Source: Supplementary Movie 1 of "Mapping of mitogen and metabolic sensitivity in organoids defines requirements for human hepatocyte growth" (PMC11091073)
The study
The authors grow human fetal hepatocytes and commercial primary human hepatocytes (PHHs, from donors after birth) as 3D organoids in domes of basement membrane extract, and test which growth factors and metabolic signals affect their growth.

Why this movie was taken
It is part of the tests of culture media for PHH organoids. Organoids were live-imaged in fetal hepatocyte expansion medium supplemented with IL6 (100 ng/ml), or with IL6 plus FXRa (cilofexor, 10 µM), an activator of the metabolic regulator FXR. The images look like greyscale transmitted light, with no fluorescent marker. The first and last frames show different fields, so the two conditions probably play one after the other; IL6 first, as in the caption, is likely but not confirmed by labels in the frames seen. The exact donor, frame interval and total duration are not stated, and no clock or scale bar is visible in those frames.

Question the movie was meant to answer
How do cells and organoids behave over time in each medium, and do cells divide?

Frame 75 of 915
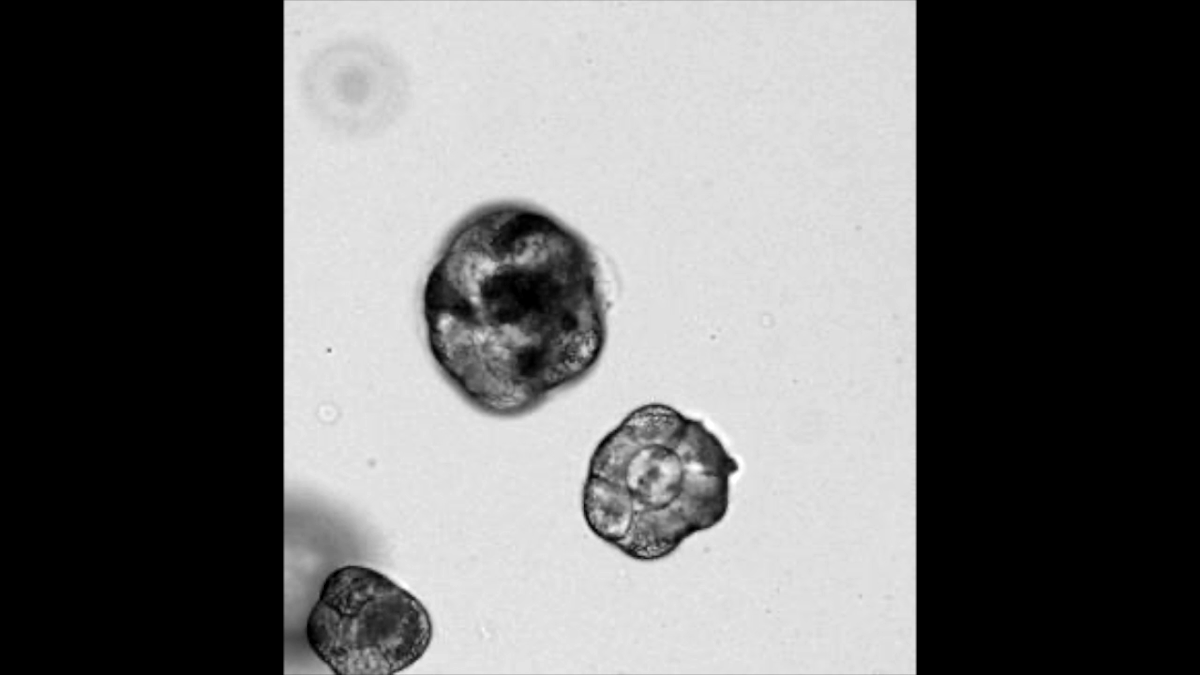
These are small clusters of human hepatocytes growing in a basement membrane gel, which stands in for the matrix that supports them in tissue. Hepatocytes normally adhere tightly and polarise, sealing narrow bile canaliculi between neighbours, and in the adult liver they rarely divide unless injury or loss of mass calls them back into the cycle. IL6 is part of that call: through gp130 and STAT3 it primes hepatocytes to respond to growth factors. FXR, the bile acid sensor, restrains bile acid synthesis and promotes export, and it also supports liver regeneration in mice. The experiment asks whether IL6, alone or with FXR activation, keeps these cells alive and dividing; the opening title card names these first organoids as cultured with IL6, so this is the IL6-alone condition.

For now the organoids are compact and separate. The smaller central one consists of a few large, granular cells that bulge outward but stay joined along clear borders, around a smooth round compartment holding dark particles. This is probably a lumen with shed material, though a large vacuole or an engulfed cell could look similar. The largest organoid is thicker, with very dark patches that could be dead cells, pigment or simply overlapping tissue. No cell is clearly in mitosis, and a single frame cannot show whether any are cycling.

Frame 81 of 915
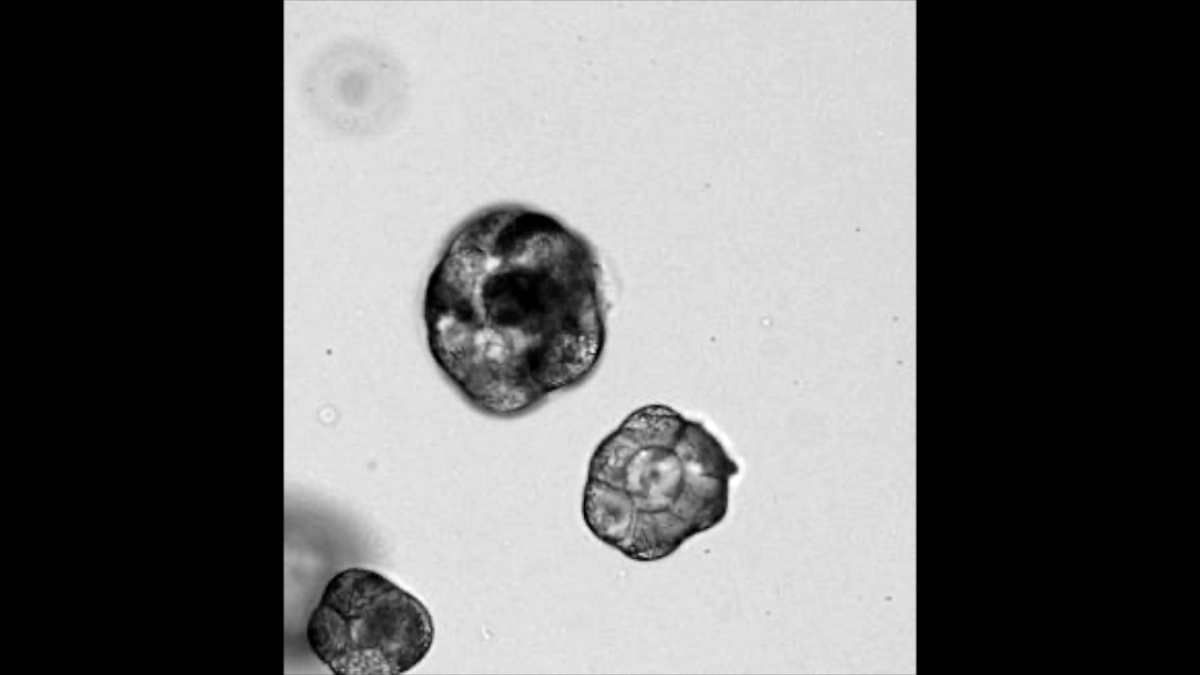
The hepatocytes are reorganising inside organoids that hold their overall size and shape, so this interval shows internal activity without measurable growth. Junctions and cortical tension probably keep the outer contour steady while organelles and contents shift beneath it. In the central organoid, the round compartment keeps its diameter, but its scattered dark particles give way to mainly one near the middle. Loose material drifting in fluid would do this, which fits a lumen but equally a large vacuole. The neighbouring cell on its lower-left flank loses its crisp oval outline and shows a darker central patch, probably from cytoplasmic rearrangement or cell rotation, though a slight focus change could contribute.

In the largest organoid, the dark core now looks more sharply bounded and the paler cells around it have shifted. The core's persistence argues against a passing overlap of cells, but does not separate dead material from pigment or thick tissue. No cell visibly splits into two daughters.

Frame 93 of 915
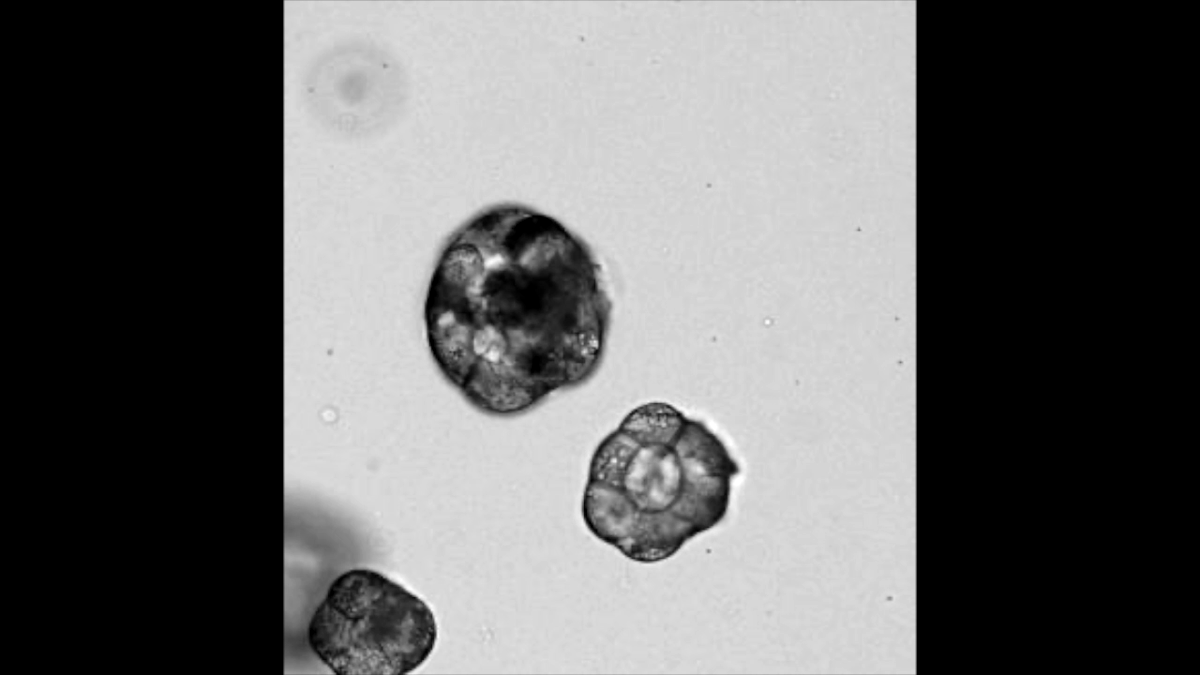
The hepatocytes are rearranging within organoids whose overall size barely changes, and individual cells now stand out as rounder lobes. In the central organoid, the top and lower-left cells bulge more distinctly between their junctions, consistent with cortical tension pulling each cell rounder while adhesion holds the group together, though a small focus shift could sharpen the same borders. Its compartment becomes slightly oval, so its wall is deformable. Several cell borders now clearly meet that wall, which favours a lumen shared by neighbours over a vacuole in one cell, without proving it. Bright droplets in the cell on its left are probably lipid or vesicles.

In the largest organoid, an upper-left cell gains a rounded outline and a cleft appears beside the bottom cell. In the lower-left organoid, a rounded cell outline emerges. Rounding can precede mitosis, but no chromosome plate or daughter pair is visible, so cell repositioning is the safer reading.

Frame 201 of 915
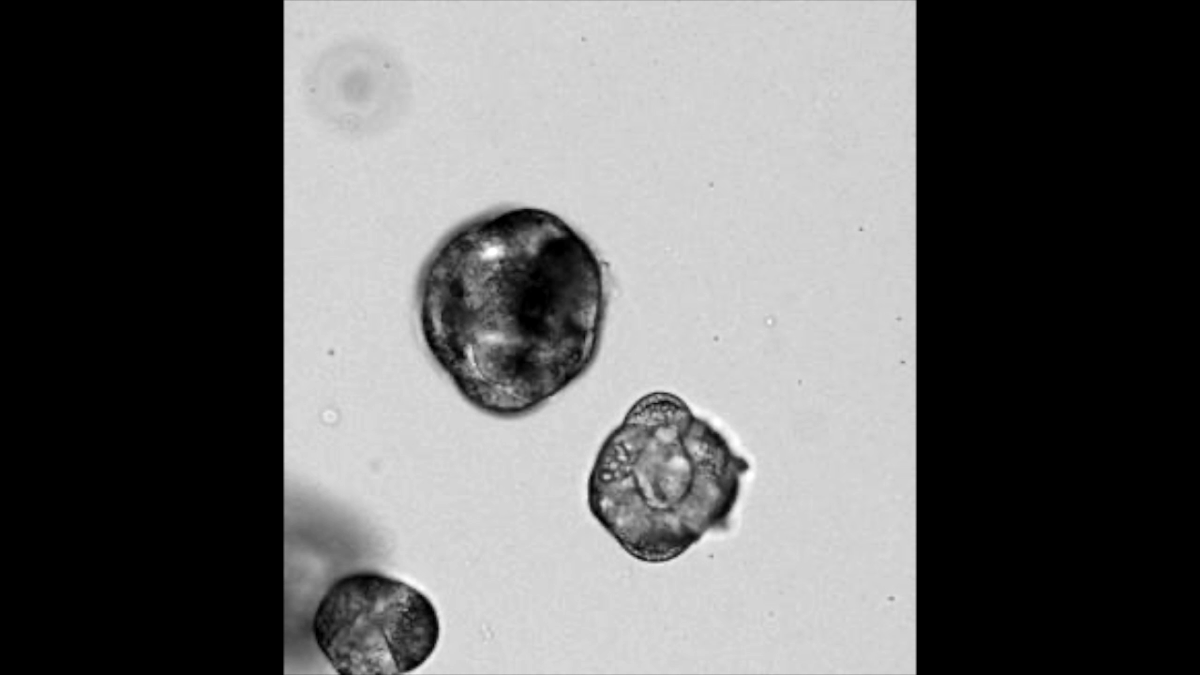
The hepatocytes are compacting: in the largest organoid the lobes and clefts gradually flatten into a smooth, rounder contour, with no clear gain in size. Cadherin adhesion and actomyosin tension around the outer surface would probably do this, by widening contacts between cells. The lower-left organoid smooths in the same way. The rounded cells noted earlier in both lose their outlines without visible daughters, which favours repositioning over mitosis. The dark core now lies mostly to one side, so cells or contents have shifted, or the organoid has turned.

The central organoid is remodelling differently. Its compartment extends toward the top cell and becomes longer and angular, as a lumen shaped by surrounding cells would if fluid were secreted or adjoining spaces merged; a changing vacuole remains possible. In the cell on its left, small bright droplets give way to fewer, larger round ones, probably fusing or swelling lipid droplets or vacuoles. The top cell bulges further, while the lower-left lobe is drawn into the outline.

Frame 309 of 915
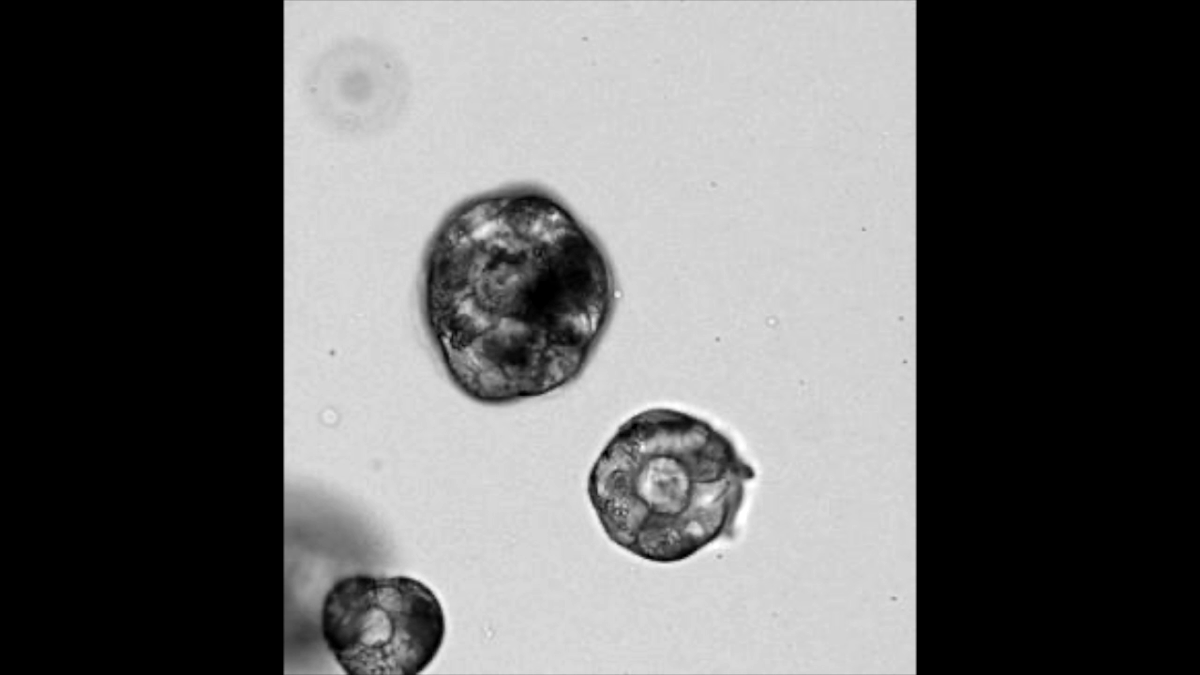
The central organoid compacts into a rounder ring of cells, and that ring starts to turn around its cavity. Most of its outer cells, with their droplet clusters, shift clockwise together by about 30 degrees while the knob on the outer surface stays put, so the cells are moving past a fixed point, perhaps debris held by the gel. In other epithelial cysts and organoids such turning comes from cells crawling together on the surrounding matrix; that cause is a guess here. The droplet-filled cell shifts toward the top in this movement before its cluster darkens, and the top cell narrows and is drawn into the outline, probably as adhesion spreads its contacts and cortical tension smooths the surface. A straight border crosses the angular compartment for a time, then is lost as the compartment becomes round again, so its elongation was reversible. Cells now border it on all sides, strengthening the case for a shared lumen, though no bile marker identifies it.

The lower-left organoid gains a pale compartment that starts small and becomes clearly round, probably a lumen filling with fluid, although a vacuole or movement into focus is possible. The largest organoid rearranges, its lower edge becomes lobed again, and its projected area rises by about 8%, which could be growth or flattening. No division is clearly visible.

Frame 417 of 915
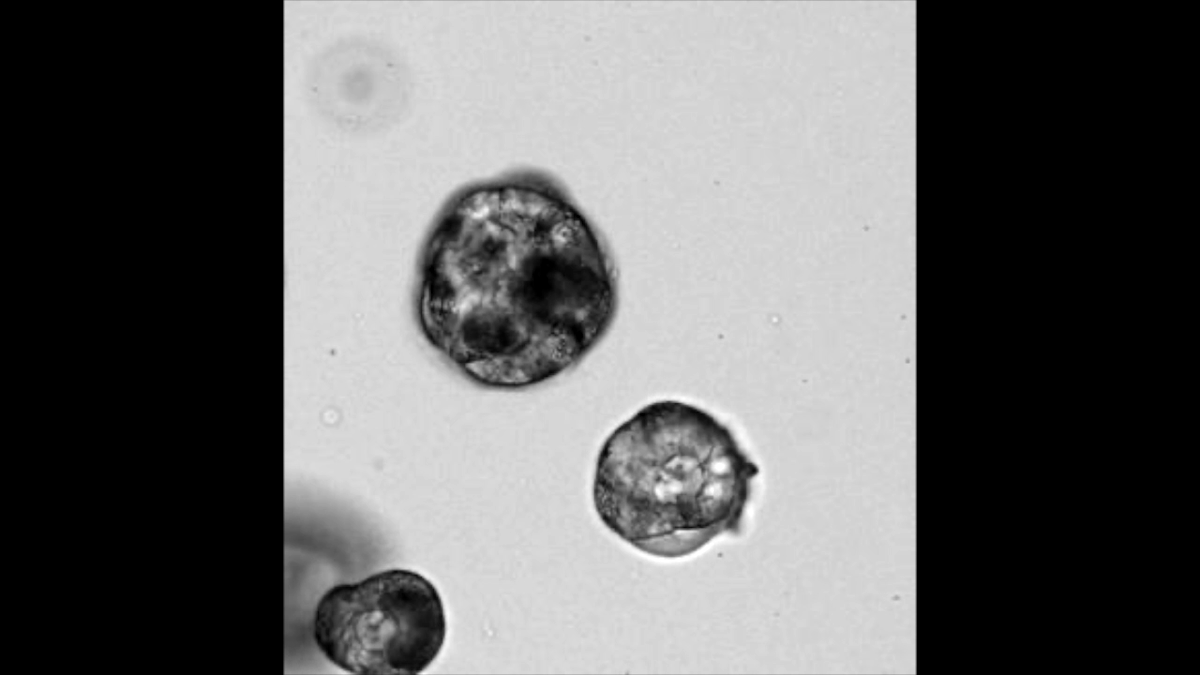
The hepatocytes around the central cavity appear to close in on it late in this interval. The ring of cells first turns clockwise by roughly another 15 degrees and then stops, while the cavity stays round and wide. Only then does the cavity shrink, within a short stretch, to a few small bright lobes with cell borders radiating from them, while the organoid keeps its outer size. Because the outer cells no longer turn in the plane as it collapses, this would fit a lumen emptying or being squeezed by apical actomyosin, as bile canaliculi of cultured human hepatocytes open and close through myosin activity (PMC4867683); tilting of the cavity out of focus could look the same. A pale crescent forms along the lower edge before the collapse and ends sharply bounded, probably a thin spread cell or a fluid-filled blister. Its earlier start argues against simple transfer of the cavity's contents.

In the lower-left organoid, the round compartment shrinks, returns as a ring, and ends as a small lobed pale patch as a surface notch deepens, so my suggestion of steady filling no longer holds; a cavity that opens and closes, or one moving through focus, fits better. The largest organoid rounds up around its persistent dark core and broadens slightly, by about 4%, with part of it bulging out of focus at its upper edge; no division is evident.

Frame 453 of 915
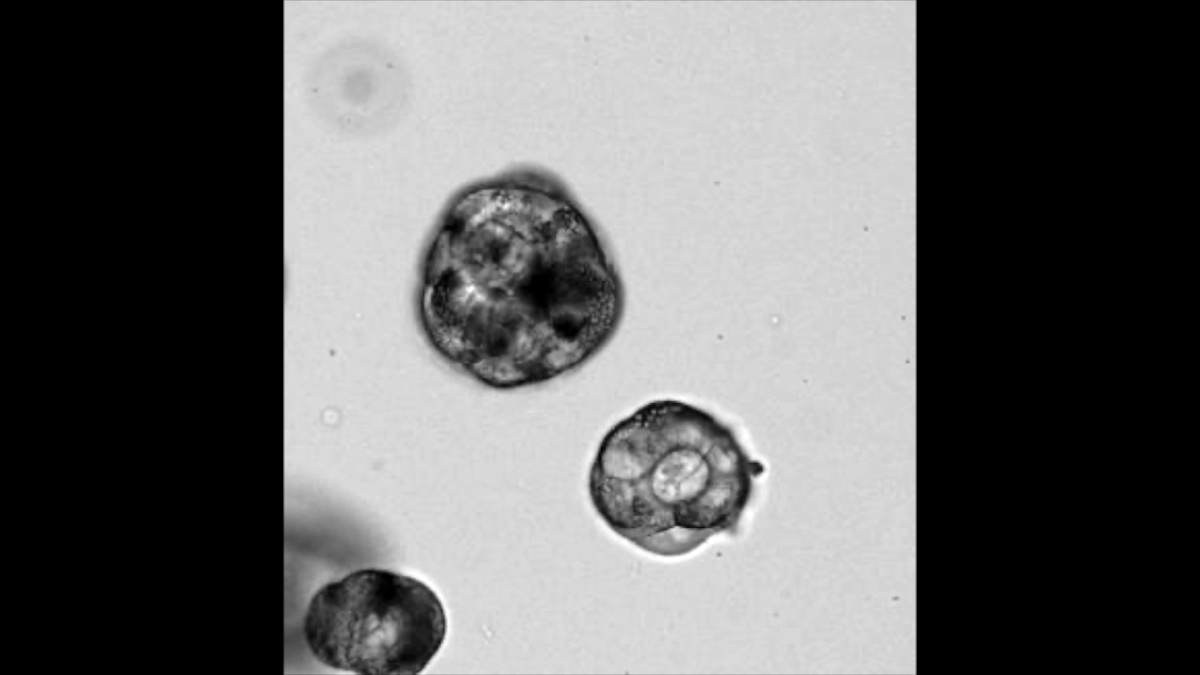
The cavity at the centre of the middle organoid reopens, so its earlier collapse was reversible. The small bright lobes gradually enlarge and join into one smooth oval compartment with material inside, as a lumen would if fluid were secreted again or apical actomyosin relaxed. The outer cells and the crescent below turn by no more than about 5 degrees while this happens, so in-plane turning of the ring does not explain the reopening; tilting of inner cells or a focus shift remain possible. The surrounding cells regain clear borders, and a second pale, rounded area emerges on the upper-left flank, either a swelling cell or vacuole or another lumen.

The lower-left organoid broadens as its notch becomes shallower, probably through renewed compaction. In the largest organoid, a droplet-rich cell becomes clearer at the edge beside the dark core, and the separate lower dark patch becomes paler, so the dark material is partly mobile or shifting in depth. No cell visibly divides, and the slight broadening does not establish growth.

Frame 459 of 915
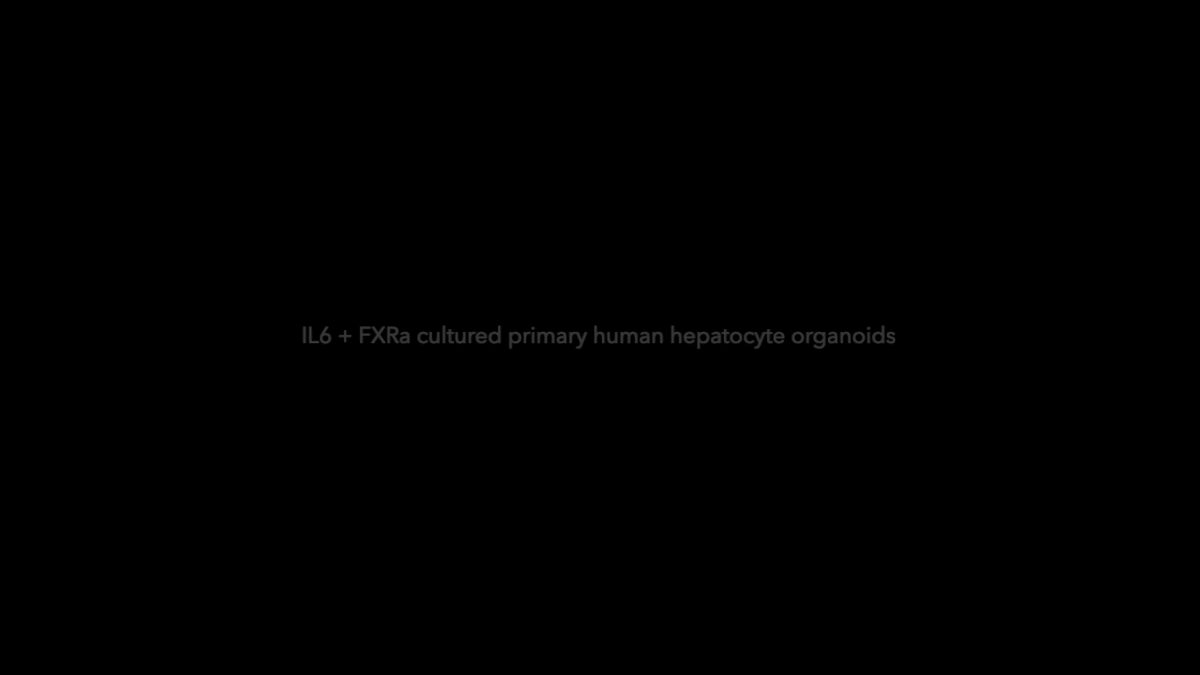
The first organoids show no further change before their recording ends, and the title card "IL6 + FXRa cultured primary human hepatocyte organoids" now introduces the second condition. Across the IL6-alone field, the hepatocytes stayed cohesive and mechanically active, rounding, compacting, turning as a ring and reversibly opening what is probably a lumen, but they showed no clear division. Two organoids did broaden modestly, by about 15% in projected area for the largest and 9% for the central one. That could be cell growth, lumen swelling or flattening, since area in one plane does not give volume. IL6 in this medium therefore seems compatible with living, rearranging organoids, though a few organoids in one focal plane could hide mitoses.

The next cells also receive cilofexor. In cultured human hepatocytes another FXR agonist raised SHP and the export pump BSEP, lowered CYP7A1 and cut bile acid content (PMC5684861). Adding this to IL6 signalling might relieve metabolic stress or favour cell-cycle entry, but that remains to be seen: the useful signs would be rounding followed by paired daughters, and sustained enlargement beyond lumen swelling.

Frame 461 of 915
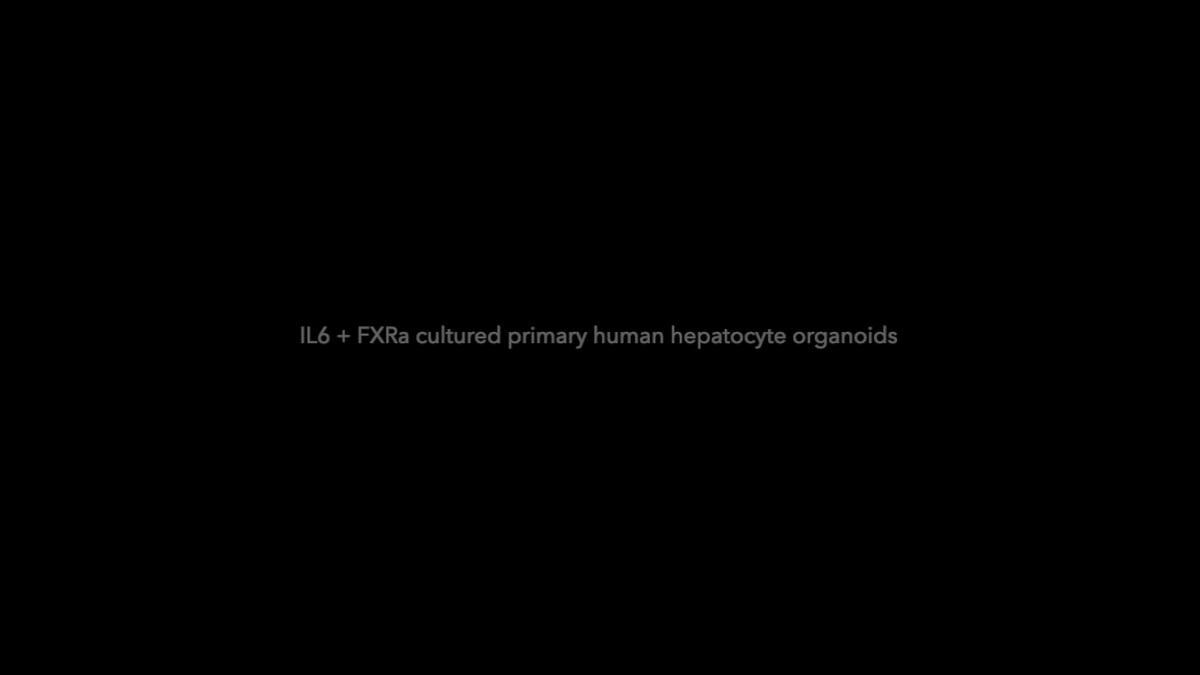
No hepatocytes are in view yet: the title card for the IL6 plus FXRa condition is still fading in, so this interval says nothing about how the cells respond to cilofexor. The break also means the next organoids are a separate culture, not the earlier ones after drug addition. Any difference will therefore be a comparison between organoids that may have started at different sizes and cell numbers, and their state in the first frames will be the baseline against which to judge division or growth.

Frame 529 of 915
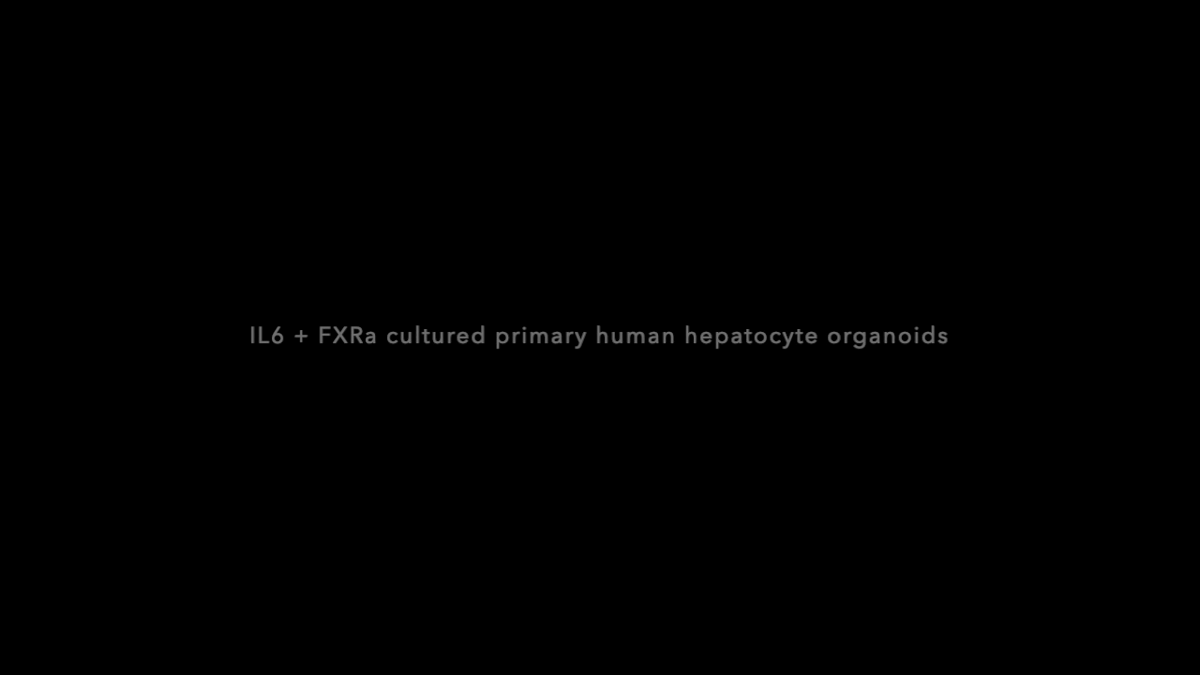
No hepatocytes appear in this interval either: only the title card for IL6 plus FXRa is shown, now fading out, so nothing can be said yet about how these cells respond to cilofexor. The frames spent on the card are not culture time, and no growth or division should be inferred across the gap.

When the organoids appear, they may already have been exposed to both signals for some time. FXR acts mainly by changing transcription, so its early effects could precede the recording, and the first frames would then show an already treated state rather than an untreated baseline.

